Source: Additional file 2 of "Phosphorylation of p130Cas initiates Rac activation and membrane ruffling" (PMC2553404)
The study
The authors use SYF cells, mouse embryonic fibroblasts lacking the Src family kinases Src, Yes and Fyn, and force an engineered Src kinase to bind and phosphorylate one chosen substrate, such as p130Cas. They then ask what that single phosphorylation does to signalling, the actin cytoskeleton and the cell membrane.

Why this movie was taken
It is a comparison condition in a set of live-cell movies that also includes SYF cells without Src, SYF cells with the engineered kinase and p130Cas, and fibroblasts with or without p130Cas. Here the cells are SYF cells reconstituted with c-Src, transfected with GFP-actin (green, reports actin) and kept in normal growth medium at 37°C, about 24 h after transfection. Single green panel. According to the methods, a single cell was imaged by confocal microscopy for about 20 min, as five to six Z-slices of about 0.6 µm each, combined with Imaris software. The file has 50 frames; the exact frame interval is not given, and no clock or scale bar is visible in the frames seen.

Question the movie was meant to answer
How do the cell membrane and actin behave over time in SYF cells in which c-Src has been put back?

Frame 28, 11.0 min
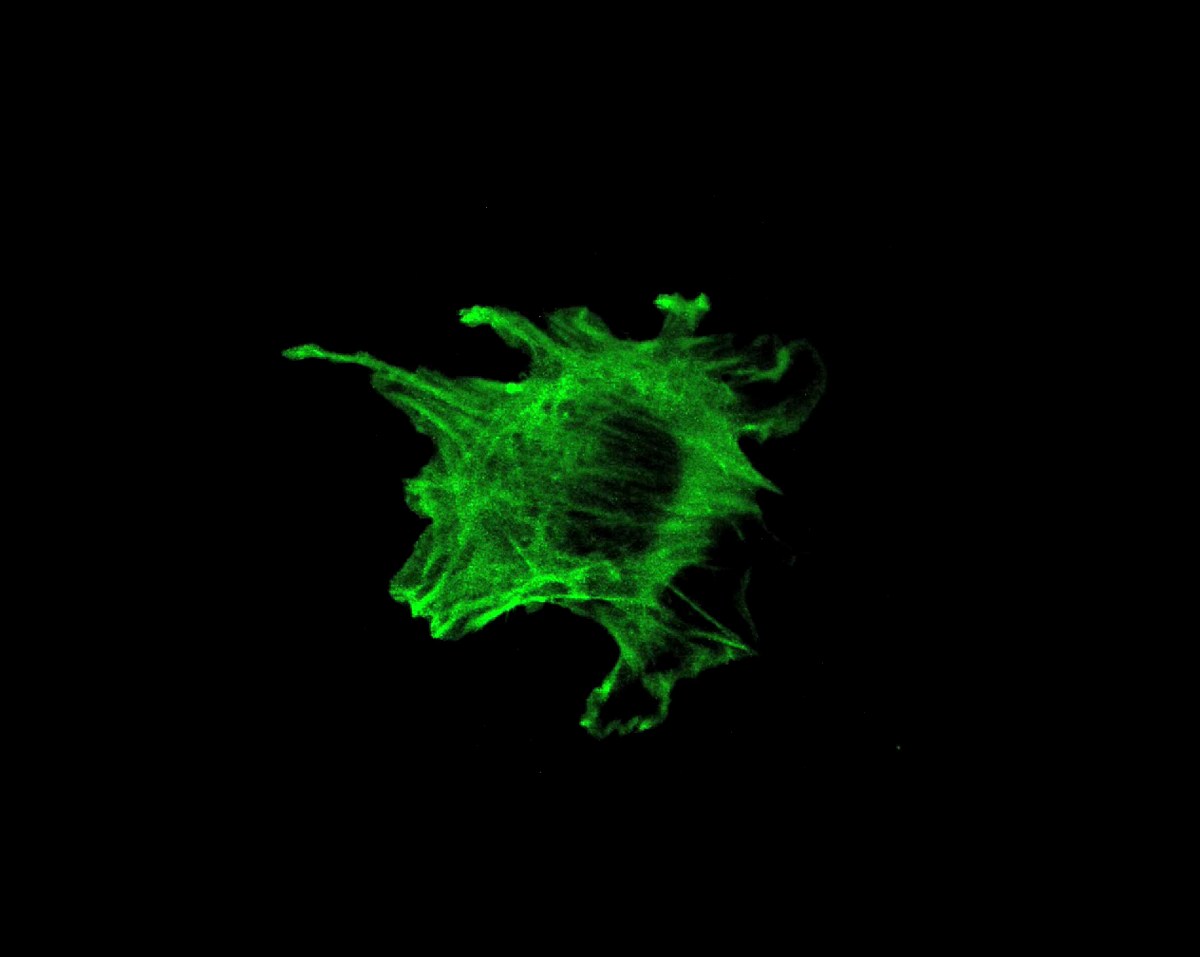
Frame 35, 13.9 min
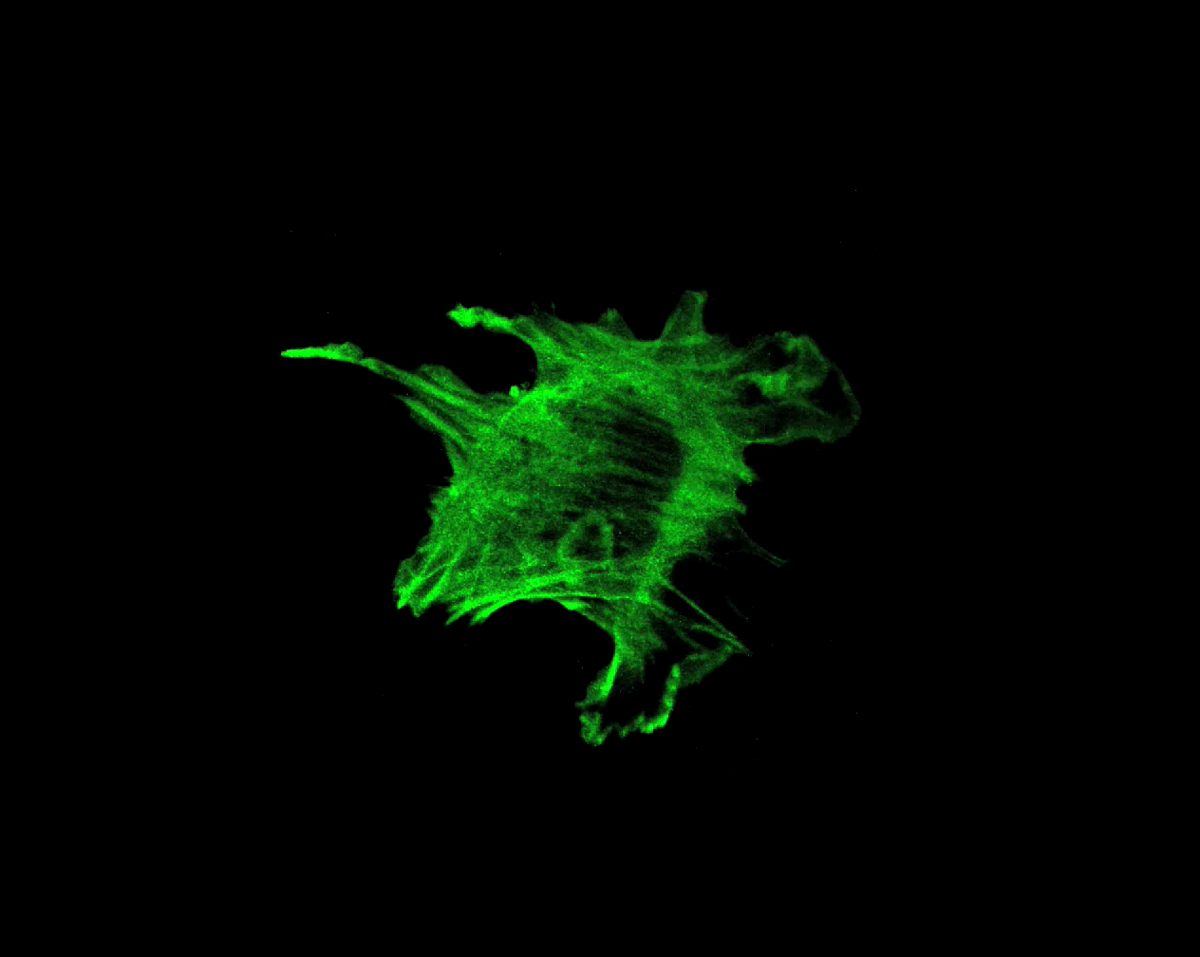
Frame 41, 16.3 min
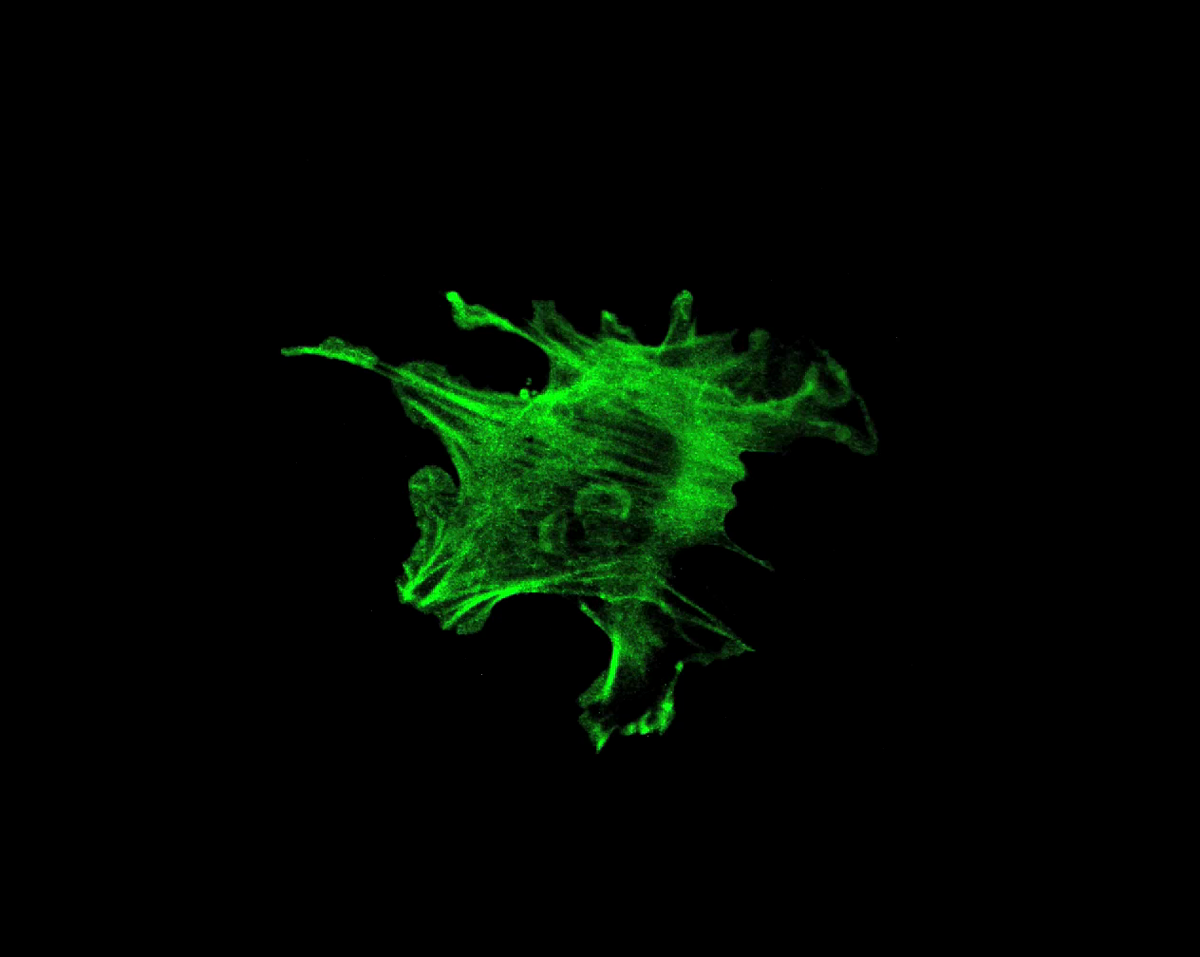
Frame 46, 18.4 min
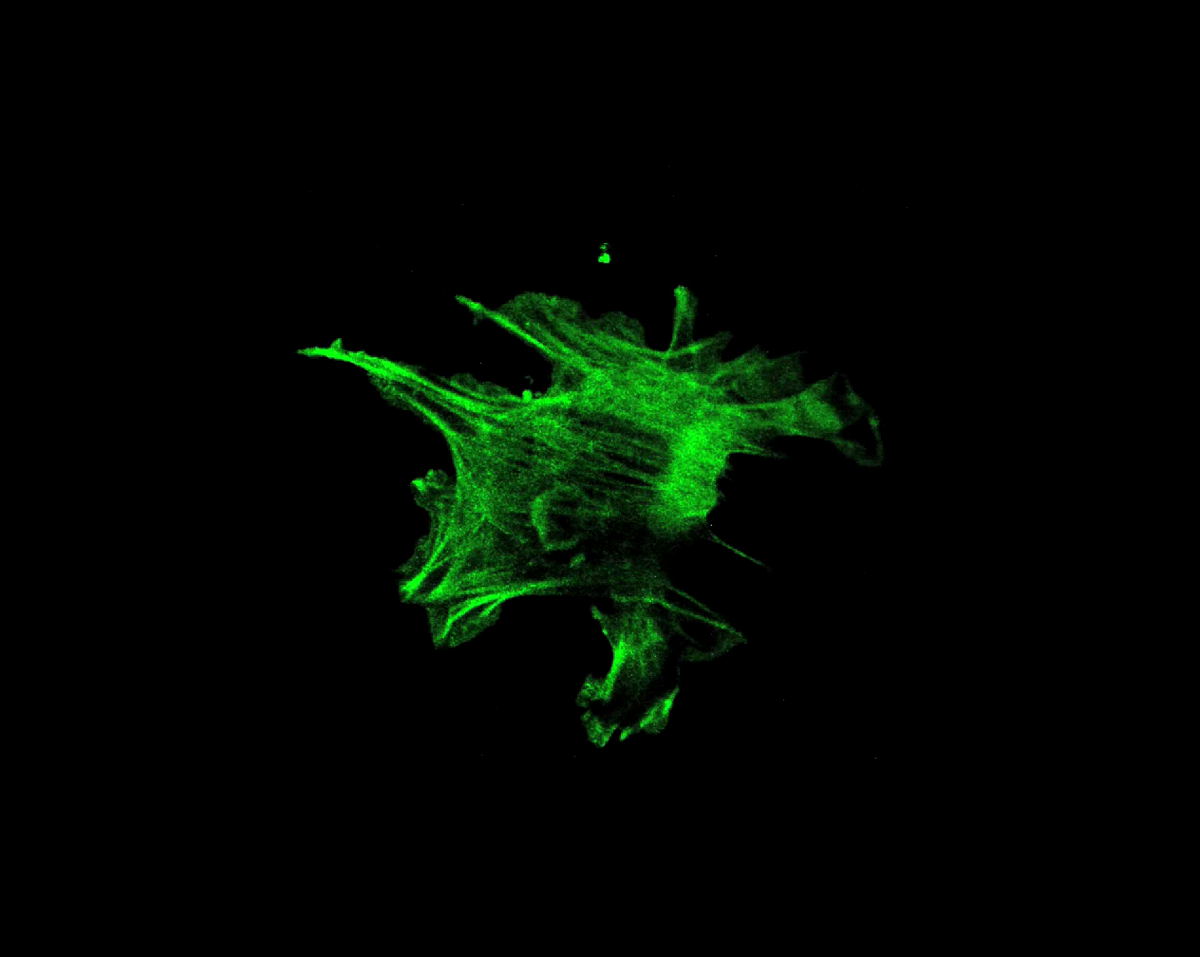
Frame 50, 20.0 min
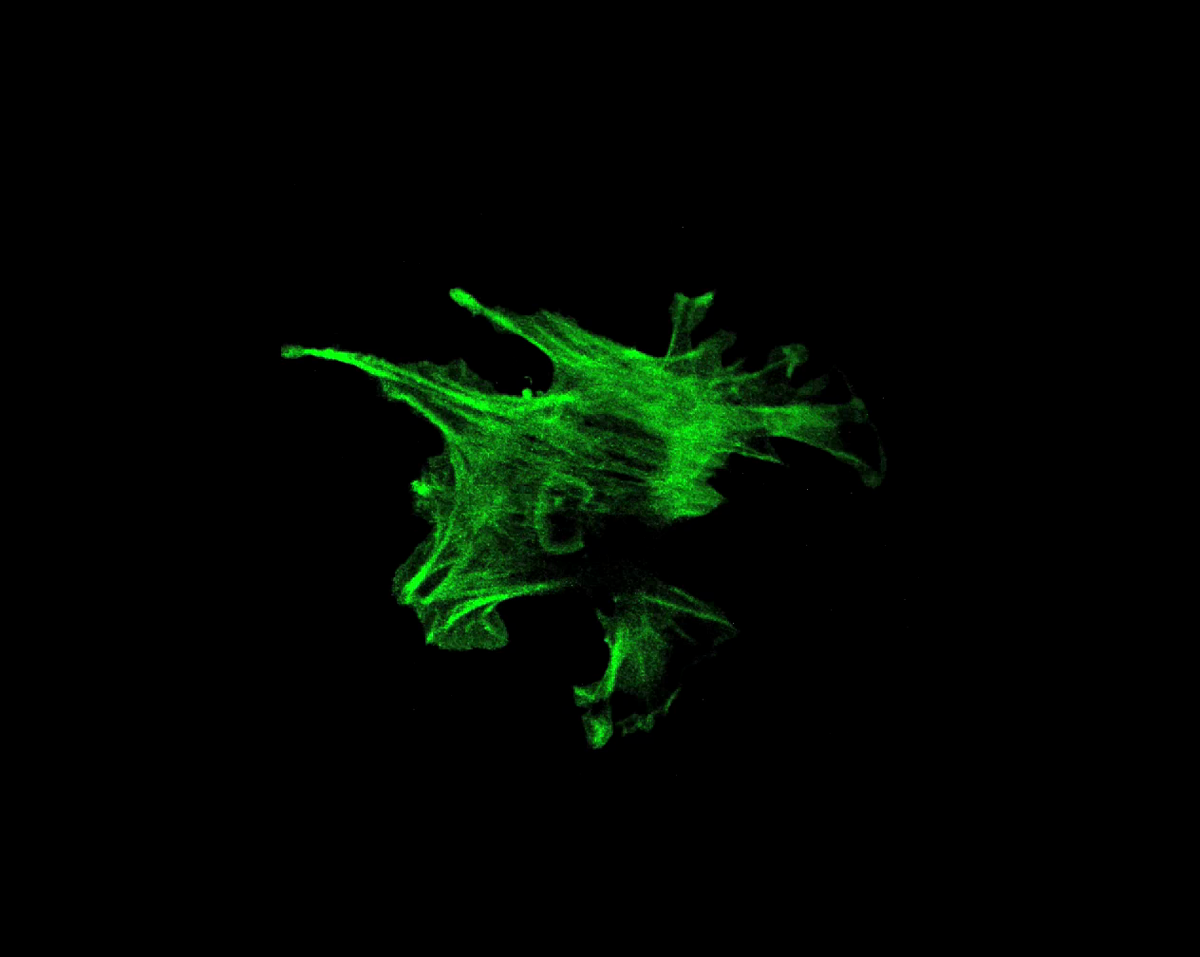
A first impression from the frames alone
The second ring arises in the first ring's wake, as an excitable medium would allow after a short recovery. The ring breaks into two arcs by 15.9 to 16.3 min. The arc near the nucleus fades, while the other curls into a small closed ring by 17.1 min, which then opens into a crescent and lengthens until almost closed by 20 min. A new ring growing from a broken piece of the old one, in territory the first front had just crossed, suggests rapid local recovery. In excitable actin systems generally, broken wave ends can curl and re-enter. Curling re-entry is inferred here from one event.

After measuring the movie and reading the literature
A broken actin ring reseals into a new ring
Once, in one mouse fibroblast with Src put back, an expanding ring of actin broke into two arcs and a second ring formed from the surviving left arc plus new actin laid where the first ring had passed one to four minutes earlier; why it did so was not tested.

Three things could not be tested: whether the arc's free end curls continuously (frames are too far apart), whether the event repeats, and what causes it. What follows is one event in one cell, in one of five movies.

The cell is a fibroblast lacking Src, Yes and Fyn, with c-Src restored and actin labelled green. From about 11 min a hoop of actin rises from the stress fibres below the nucleus and widens into a ring. Its top and left walls advance about 5 pixels per frame, while the cell drifts no more than 1.

At 15.9-16.3 min the ring parts into an inverted-U arc near the nucleus and a left arc. At 16.7 min the emptied gap is bridged by bright actin, and at 17.1 min, in a single frame, a small closed ring stands there. It then opens on its right and lengthens to a nearly closed crescent by 20 min. The first reader's description is right.

The reading needs correcting. The second ring is not wholly new: its left wall is the first ring's left front, carried over and then stalled. New are the top bridge and a short-lived inner wall. Seven of 16 sampled points were passed twice, 1.2 to 4.1 min apart; the other nine were not cleanly. Actin could thus assemble again at some places within minutes, which suits an active medium, but this is no measured recovery time.

Several measurements go against curling. Arcs appear inside the ring before it has clearly opened, so division by an internal strand remains possible. The inner wall is weak in two of the frames that should show it moving. The left wall stalls rather than rotates. Parts of the interior were as dark before the front as after it, and later loss of signal beside the ring may exaggerate its open side.

No such ring was seen in sampled frames of four companion movies. With one cell each and a detector that missed the known ring, this says nothing about Src.

The source paper reports only ruffles and 'active actin reorganization', and its fixed c-Src cell shows no ring. The nearest known result is dorsal ruffles in fibroblasts that split into arcs, recur after about 6 min and occasionally spiral. Embryonic fibroblasts also show ventral actin waves, with speeds like my scale-dependent estimate. What remains new is one example of an arc resealing. Fast imaging of the lower surface in many cells would settle the mechanism.

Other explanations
Probabilities exclude one another and add to 100% with the best explanation.
1. Partition: an internal strand divides the ring and one compartment persists (15%). For: internal arc at 39, neighbouring loops at 40-41. Against: the gap really empties at 41.
2. Independent second wave or ruffle starting beside the old arc (10%). For: CDRs recur at one place about every 6 min, and 24.5 s sampling could hide a new start. Against: left wall carries over.
3. Projection artefact: overlaid dorsal and ventral structures, or stress fibres completing the outline (7%). For: merged slices, a fibre-like line near y 511 crosses the ring. Against: fibres do not move as the arcs do.
4. Podosome rosette fission (3%). For: known in Src-transformed fibroblasts. Against: no dots resolved; reported median lifetime 204 min and fission interval 78 min; c-Src here, not an active mutant.
Drift, bleaching and repeated frames were rejected; the dimming at 46 comes after the ring re-formed.

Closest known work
NEAREST: PMC4289068 (opened), Bernitt 2015. Fibroblast circular dorsal ruffles start at a point, grow as rings, divide into two arcs that continue, sometimes spiral (period 5-10 min), and recur at one place after about 6 min. Same: ring, break into arcs, renewed passage within minutes. Differs: NIH 3T3 X2 cells and faster waves. What is left as new: one example of a surviving arc resealing into a ring in a c-Src-restored SYF cell; the passages read do not describe resealing, but I did not see that paper's movies.
PMC5481797 (opened), Bernitt 2017: CDRs as bistable fronts, with spirals and break-up under wave instability; shows excitability is not the only model.
PMC3206032 (opened), Case and Waterman 2011: ventral F-actin waves, infrequent in MEFs; no resealing in passages read.
PMC5765046 (opened): rosette fission in Src-transformed fibroblasts, far slower.
PMC12380181 (opened): review of excitable waves and refractory wake.

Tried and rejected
Automated ring detector: no output, then found beads, not the known ring; negatives discarded. Drift, saturation and repeated frames tested and rejected. General actin depletion behind the front: not supported at two of the points sampled. Free-end tracking beyond ridge overlays: not run, and motion between frames makes it ambiguous. Searches for breakage with re-closure gave no exact match.

